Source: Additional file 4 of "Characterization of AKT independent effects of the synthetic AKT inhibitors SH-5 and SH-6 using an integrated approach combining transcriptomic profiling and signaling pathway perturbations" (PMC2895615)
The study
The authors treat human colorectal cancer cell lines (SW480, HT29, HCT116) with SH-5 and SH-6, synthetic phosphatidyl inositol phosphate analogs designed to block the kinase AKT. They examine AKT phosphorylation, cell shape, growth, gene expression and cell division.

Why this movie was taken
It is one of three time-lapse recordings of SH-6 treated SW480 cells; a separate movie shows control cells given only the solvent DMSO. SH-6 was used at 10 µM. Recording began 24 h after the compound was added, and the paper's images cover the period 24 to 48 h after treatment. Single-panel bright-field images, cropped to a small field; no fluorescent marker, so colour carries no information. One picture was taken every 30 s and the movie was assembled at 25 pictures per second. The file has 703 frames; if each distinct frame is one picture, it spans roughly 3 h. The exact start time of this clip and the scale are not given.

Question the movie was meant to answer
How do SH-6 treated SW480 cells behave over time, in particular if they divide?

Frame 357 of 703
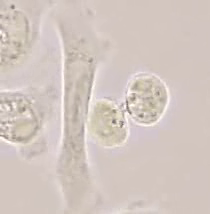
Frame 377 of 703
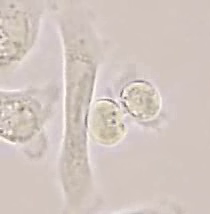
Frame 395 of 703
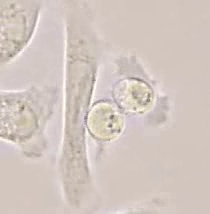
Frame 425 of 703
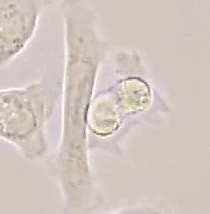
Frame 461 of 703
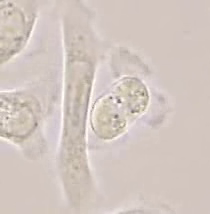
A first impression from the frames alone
Clear cytoplasm swells on the facing sides of the daughters just before their boundary is lost. Frames: the outer daughter's granules lie on its far side while a clear rounded bulge faces its sister (395). The upper, sister-facing part of the inner daughter then clears while dense material lies below (422 to 425), and a pale neck joins them by 442. Inference: pressure-driven cytosol may enter the region of the bridge as the cortex beside it weakens, so reopening could start with a local loss of cortical stiffness or of membrane-cortex attachment at the cleavage site. This order is not explained by the background. Tilted cells and overlapping blebs could give the same picture.

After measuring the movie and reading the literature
A clear bulge precedes one re-fusion, not another
In one of three drug-treated cell pairs, a daughter cell briefly pushed a clear bulge toward its sister about half an hour before the two merged, but in a second pair a similar bulge closed and the cells stayed apart for over two hours, and in the third none was seen, so there is no evidence that the bulge starts the merging.

The test this idea needs, imaging of cortex and membrane in depth across many pairs, cannot be done with these files. What can be asked is whether the bulge is there and whether it goes with re-fusion. It is there; the link is not supported.

In the main movie the outer daughter's granules retreat to the far side at about 387-399, and a clear convex zone faces the sister, 13-22 degrees from the axis. The inner daughter's contents then shift at 409-425, but at 409-421 its clear part points 69-92 degrees off axis. It measured 14 degrees at 393 and 405, which goes against that, though no bulge is visible then and a focus or compression step falls at about 399-405. The later sister-facing clearing, from 437, coincides with the neck itself.

Each file frame is 30 s, from the figure's minute labels. The outer bulge refilled by about 405. A pale join is visible by 427-441, and dense cytoplasm crosses at about 451-457.

Across the three SH-6 pairs, all re-fuse. Two of six daughters show a large clear sister-leaning bulge. In the main pair re-fusion follows within 40 min. In S5 the crescent at 165-173 closes by eye, and two outlines persist for about 147 min; frames every 2 min from 271 to 443 show small blebs, some between the sisters, but no large clear bulge. In S6 none was seen and none of 94 measured frames met the criterion. So the proposed order holds in 1 of 3 pairs.

The measurement is weak. The same criterion fires in 7 of 70 control frames without a visible bulge, and in S5 it stays on after the crescent has gone. The claim therefore rests on the visible outline of two cells, and no drug effect can be stated.

The best reading is a transient bleb-like shift in compact new daughters (about 0.55), with tilt a serious rival (about 0.23), above all for the inner daughter. Cortical weakening and pressure are untested inference.

The paper reports persistent bridges and re-fusion, and Fig 6B pictures these states without comment; Fig 6C skips the S5 interval. Figs 4 and 5 show binucleation and midbodies, not the cortex. The nearest work, on IPIP27, already links equatorial blebbing in a phosphoinositide defect with failure in some cells and success in others. What is left here is one small, unquantified brightfield example.

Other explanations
(1) Local bridge-side cortical weakening starts reopening: about 0.12. For: order in 1 of 3 pairs and aligned outer bulge. Against: outer bulge refills first, inner shift is off axis at 409-421, S5 bulge followed by about 147 min apart, no bulge in S6.
(2) Tilt, rolling or out-of-plane movement: about 0.23, more for the inner daughter, whose dense body becomes a compact dark disc at 411-421. Against for the outer daughter: its outline itself extends. No z-stack, so not excluded.
(3) Focus or compression artefact: about 0.05. A step exists, but the outer bulge precedes it and Fig 6B shows the same state.
(4) Cytoplasm exchange through an open bridge: not tested; segmentation failed.

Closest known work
Nearest: PMC6408333 (IPIP27; opened at matching passages). Same: bulging beside the division plane in a phosphoinositide defect; about 50% of cells bleb equatorially, about 30% of those fail and the rest divide, about 70% of failures had blebbed. Differs: Drosophila cells in that count, gene loss, earlier stage, many blebs. Left as new here: only a single large clear zone in 2 brightfield daughters, long after furrowing in one drug-treated line.
PMC6933522 (CLIC4/CLIC1; opened): excess blebs and late reunion of daughters; blebs are polar.
PMC12886786 (opened at passages): cites septins anchoring the ingressed furrow against regression.
PMC5230765 (opened at passages): nothing matching.
PMC3281004 (abstract only): equatorial surface softening in normal C. elegans cytokinesis.

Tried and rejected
Yellow-threshold outlines follow only dense cytoplasm, so no volume comparison. Half-to-half grey and texture asymmetry and dark-granule centroid were inconclusive for the inner daughter. The dense-material offset found both visible bulges but also fired in 7 of 70 control frames and through S5 frames 183-199 after the visible crescent had gone; it depends on hand-placed centres and fixed radii. An earlier reading of a weak sister-facing cap in S6 is withdrawn: the upper cell's clear side measured mostly 98-164 deg from its sister in the listed frames from 319 on. An earlier statement that S5 daughters are simply flat before re-fusion is corrected: the lower one carries many small blebs. The first S3 pair was judged by eye only.

